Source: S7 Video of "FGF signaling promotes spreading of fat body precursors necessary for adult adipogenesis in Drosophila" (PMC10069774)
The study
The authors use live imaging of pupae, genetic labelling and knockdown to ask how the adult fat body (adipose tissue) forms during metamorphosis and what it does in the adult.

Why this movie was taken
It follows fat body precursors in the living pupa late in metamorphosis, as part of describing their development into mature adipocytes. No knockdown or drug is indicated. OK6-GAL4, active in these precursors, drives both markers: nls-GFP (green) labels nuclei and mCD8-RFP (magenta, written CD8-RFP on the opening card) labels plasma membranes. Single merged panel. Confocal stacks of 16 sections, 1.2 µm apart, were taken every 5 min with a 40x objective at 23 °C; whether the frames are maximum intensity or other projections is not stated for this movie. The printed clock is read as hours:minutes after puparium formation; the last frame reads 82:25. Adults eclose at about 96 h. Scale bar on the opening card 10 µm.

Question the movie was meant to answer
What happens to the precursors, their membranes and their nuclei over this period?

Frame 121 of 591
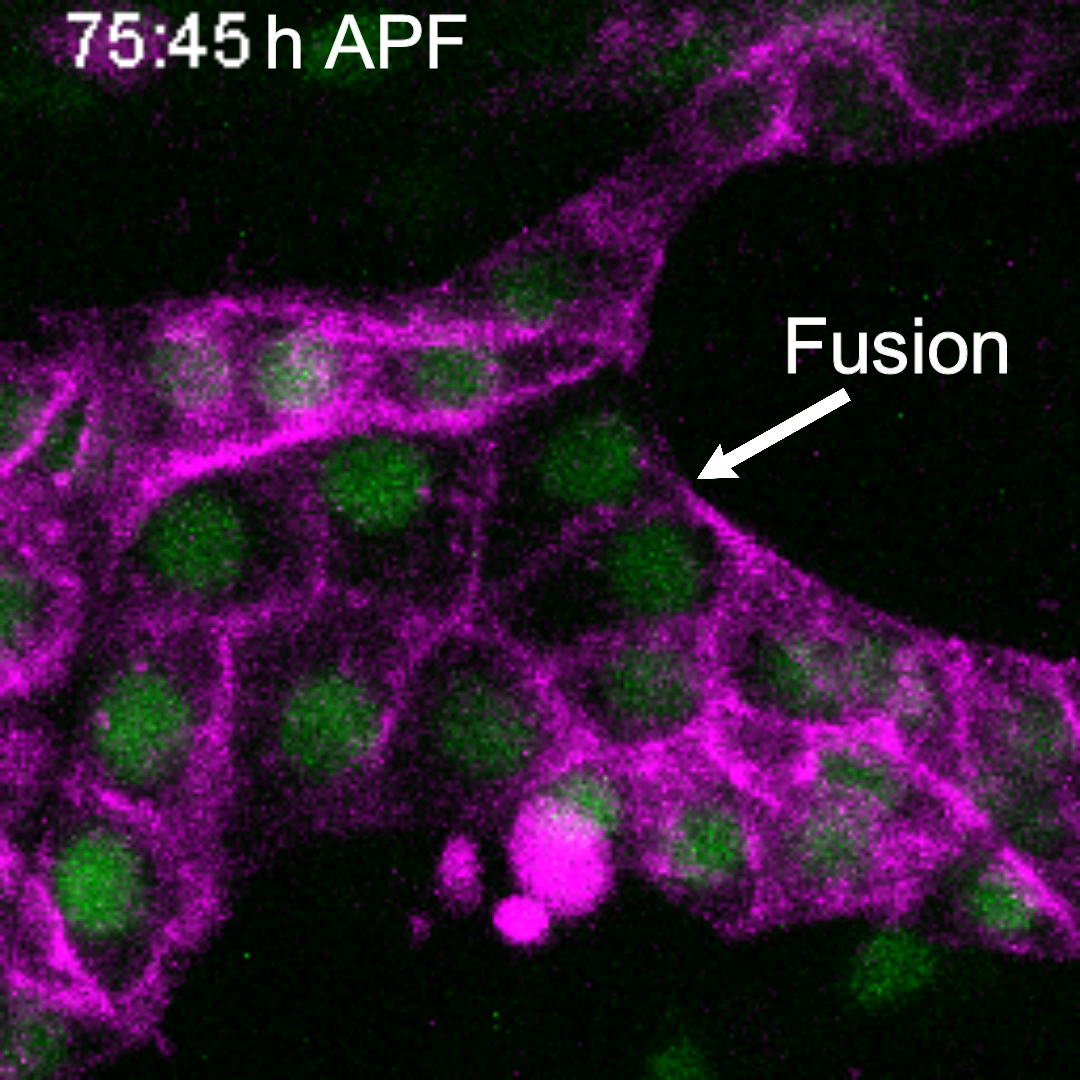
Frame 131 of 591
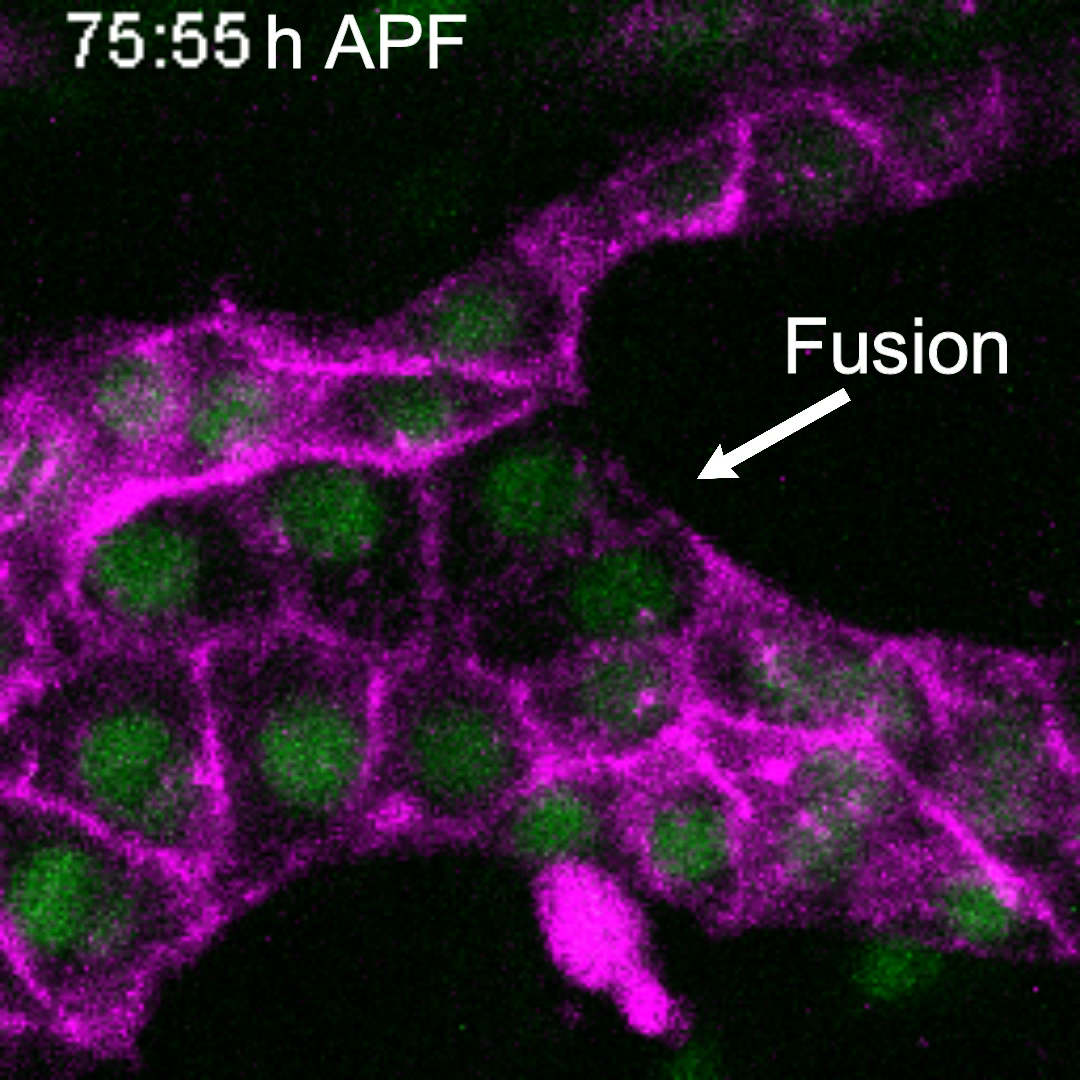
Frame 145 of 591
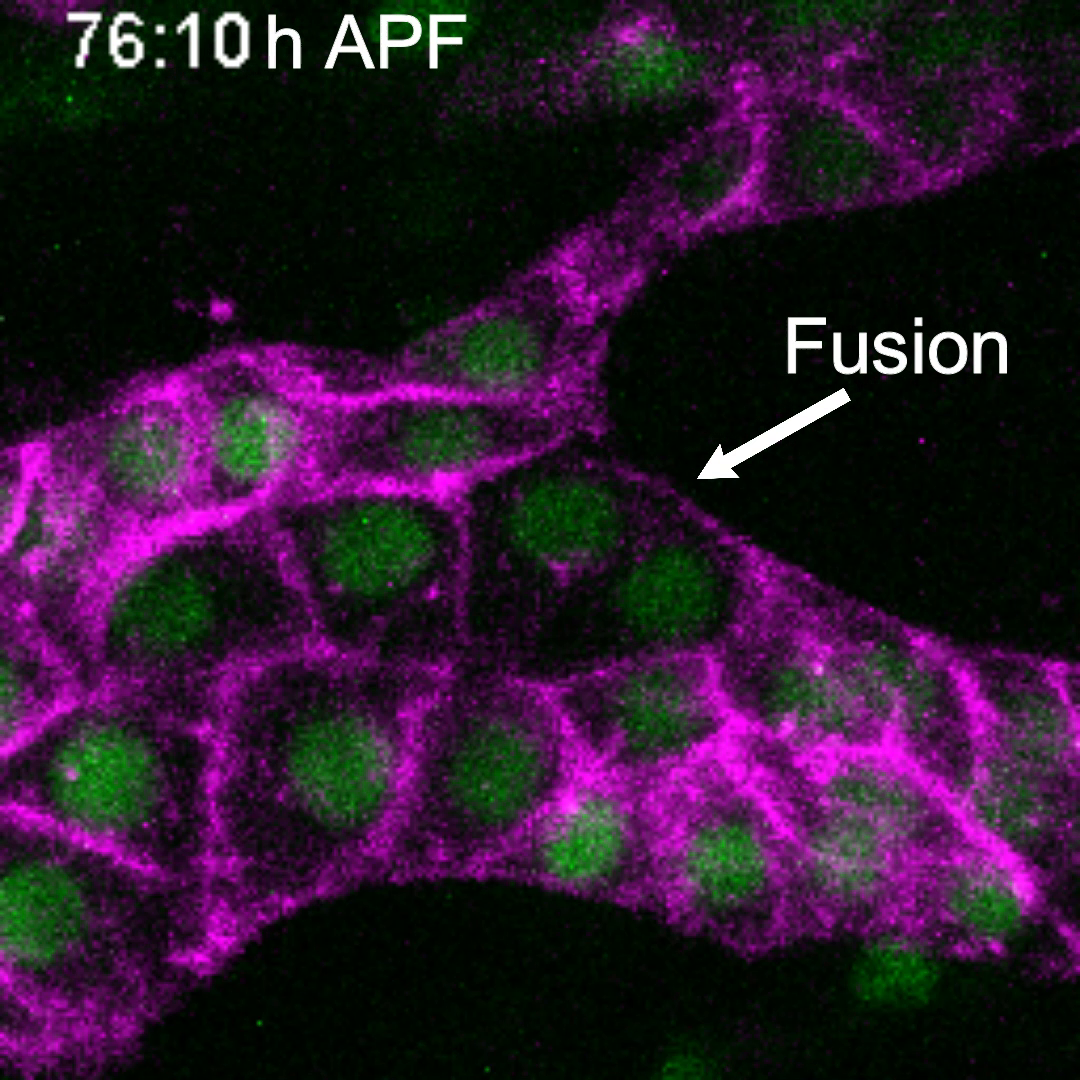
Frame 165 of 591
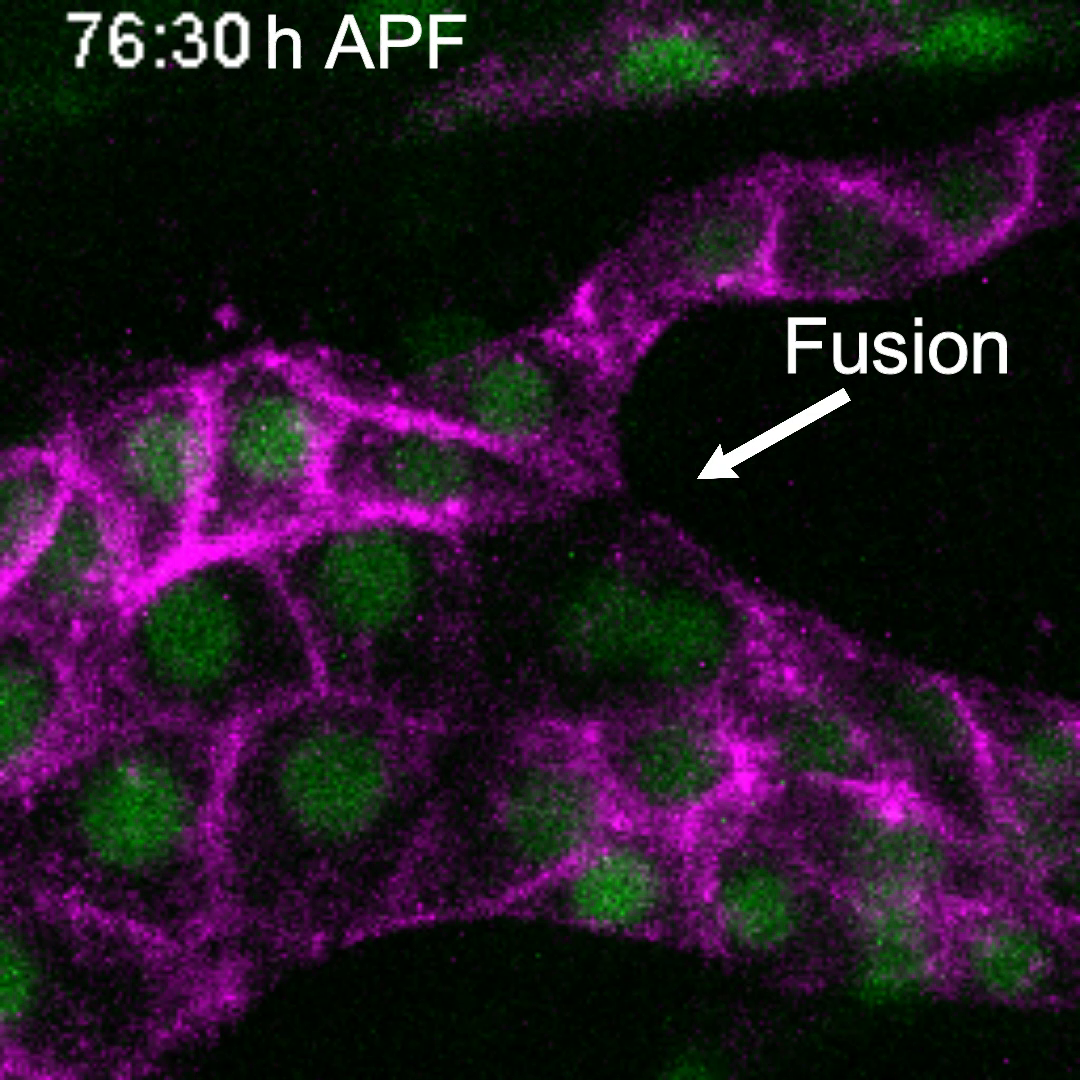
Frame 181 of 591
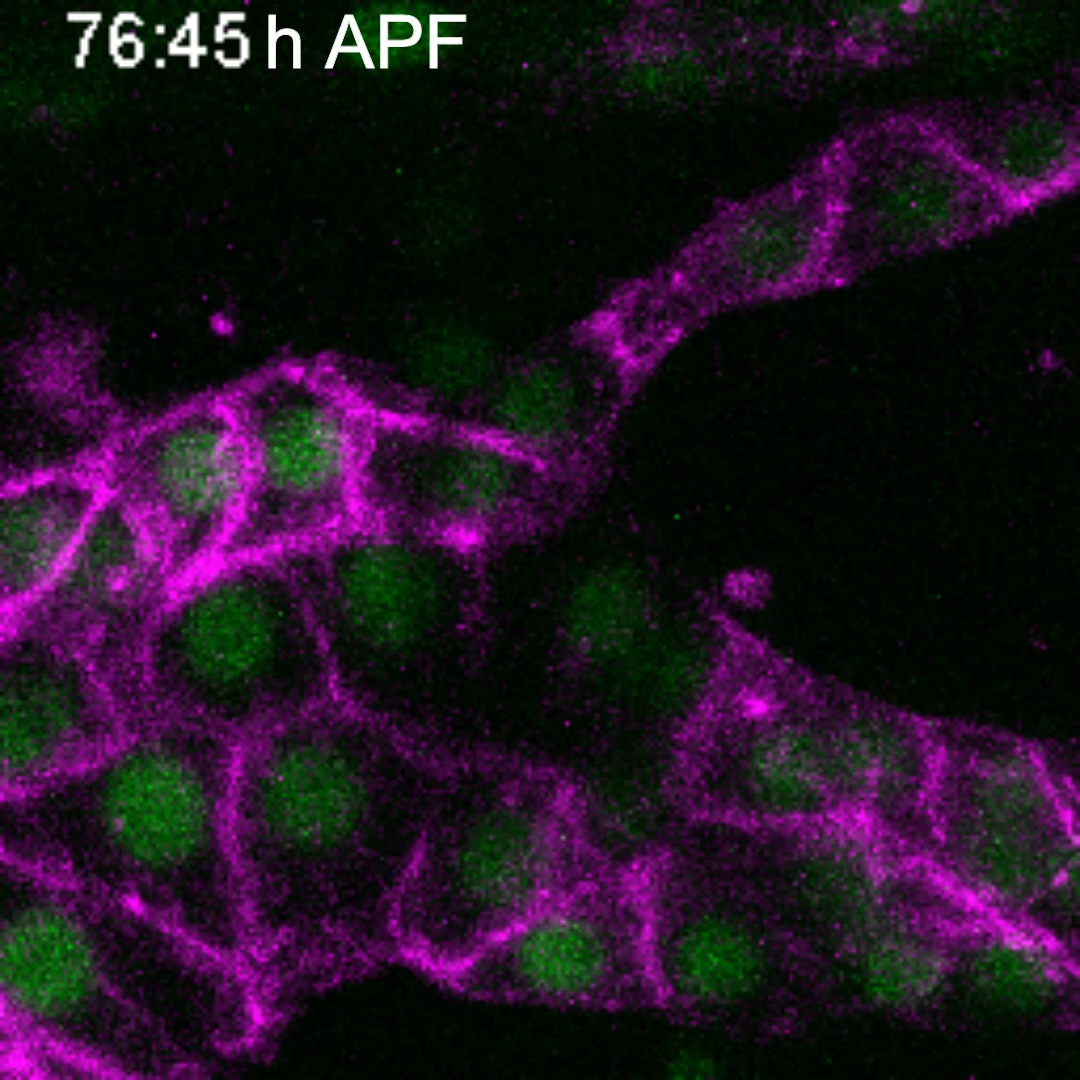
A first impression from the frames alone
Walls open from one side and leave a stub at the other end, as if one pore widens along the membrane. Seen: at site 1 the wall goes patchy between the nuclei while its inner stretch remains last. At site 2 the inner half is lost first; the outer half shrinks to a stub on an adjoining wall, then to specks. At site 3 the wall persists mainly at its inner end, then as a dim stub. Loss takes about 15-40 min. Inference: an opening starting off-centre and running toward one junction fits better than even dissolution of the whole wall, and fragmentation into patches may be the last step. Established: in fly myoblasts it is debated whether pores are single or multiple and how leftover membrane is cleared. Caveat: 5 min sampling and local tilt can imitate a one-sided loss.

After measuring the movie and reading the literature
Dividing walls vanish unevenly between merging fat cells
When neighbouring fly fat-cell precursors merge, the wall between them disappeared clearly from one end in only one of three filmed cases, so the movie does not show that a single hole opens and spreads along it.

Adult fat body precursors become binucleate by merging, and this movie shows three marked pairs losing their shared wall. The paper already reports that loss; its Fig 7D is our first site. The open question is whether the wall opens from one side, as one widening pore would. The decisive tests, depth stacks and a cytoplasmic mixing marker, are not available, and images come only every 5 min.

I followed both nuclei of each pair, traced the wall between them and compared its two halves, with six neighbouring walls as controls. One of three sites fits. At site 3 the outer half falls from 60 to 21 in one step while the inner half remains for three time points. This holds under five analysis settings, and none of the six control walls shows such a run. It speaks for a real end-first loss there, though as a step and a hold, not a seen progression.

The other two do not fit. Site 1 is patchy and its asymmetry changes sign. Site 2 first blurs all along, then shows a central gap with pieces on both sides (338), then a brighter inner piece (343), and only then a stub on the adjoining upper wall (348). The stub is there; the steady retreat is not.

Control walls show how far the view can mislead. One persisting wall looks half lost at frame 137, is a dot at 142, whole at 147 and stub-like at 152. Another nearly disappears at 157-167 and is back by 187. Tilt or focus shift, my inference, would explain these. At site 3 the brightness ratio of the two nuclei shifts together with the wall and later shifts back, and a thin line reappears between the nuclei at 531-541; both count against a simple reading of that site.

So what is seen is uneven loss with leftover pieces in three pairs. Pore number, position and mechanism are untested. In wounded fly epidermis, mixing precedes visible border loss by over ten minutes, so the last stub may say little about where fusion began.

Both modes are known elsewhere: C. elegans hypodermal cells widen an aperture, while live fly myoblasts show membrane disintegration judged inconsistent with a single pore, with membrane puncta. What is left as new is the tissue and one end-first example. No other movie of the paper that I opened can test it (S3).

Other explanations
1. One off-centre pore widening to one junction (first reader). For: site 3 (1 of 3), single-frame stub at site 2. Against: sites 1 and 2; no consistent end (inner end remains at 3, outer at 2); step-and-hold rather than progression at site 3; no mixing marker. About 0.12 as a general mode, about 0.4 for site 3 alone.
2. Several gaps or disintegration. For: patches at site 1, central gap at site 2, rod and specks at 353. Against: specks occur throughout segment 2; a central gap in one frame may be tilt. About 0.35; overlaps with the best explanation and is not separable here.
3. Only tilt or focus, no fusion. For: c1b, c1c, c3a dips recover; a thin magenta line reappears between touching nuclei at site 3, frames 531-541, unexplained (remnant, trapped marker, or wall seen again). Against: walls otherwise stay lost, nuclei come together, and fixed-tissue counts of multinucleate cells rise (Fig 7C). About 0.05 for all three; higher for site 3 because of the line.
4. Even fading of the whole wall. For: site 2 at 333, site 1 at 142. Against: leftover pieces. About 0.15.

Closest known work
Nearest: PMC4256407 (opened), live fly pharyngeal myoblast fusion: 'dramatic disintegration of the intervening membrane' 'inconsistent with expansion of a single pore, as occurs in fusion of the hypodermal cells' of C. elegans, with membrane puncta at membrane discontinuity. Same: break-up with bright leftovers. Different: tissue; it argues against a single pore. Left as new: only that uneven loss is seen in adult fat body precursors, with one end-first example.
PMC4723337 (opened): C. elegans hypodermis, mixing then widening of the aperture seen by junction displacement; the claimed mode in another animal and marker.
PMC13597085 (opened): fly pupal epidermis; gradual junction loss lags cytoplasmic mixing by more than 10 min; junction marker, wound-induced.
PMC8834112 (opened): review; multiple pores form and enlarge in fly flight muscle.
PMC5612239 (opened): membrane disassembly in C. elegans fusion.
PMC5047678 (opened): fly myoblast junction dissolution before pore formation.
PMC1838987 could not be opened.

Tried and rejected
Whole-field focus metric: jumps when the white arrows are drawn; not used. Candidate control c2a: contrast too low. c1a and c1c after about frame 152: kymograph loss came from tracking or focus failure, since the walls are visible later, so those frames were left out of the AI counts; c1c frame 117 (AI +0.75) was excluded from a check because bright debris lies on it. Nuclear GFP ratio as a fusion clock: noisy; site 1 goes from about +0.3 to 0 before wall loss, but persisting pair c1b ranges from -0.09 to +0.66. AI spread alone does not separate fusing from persisting walls; only the run of three at site 3 does.

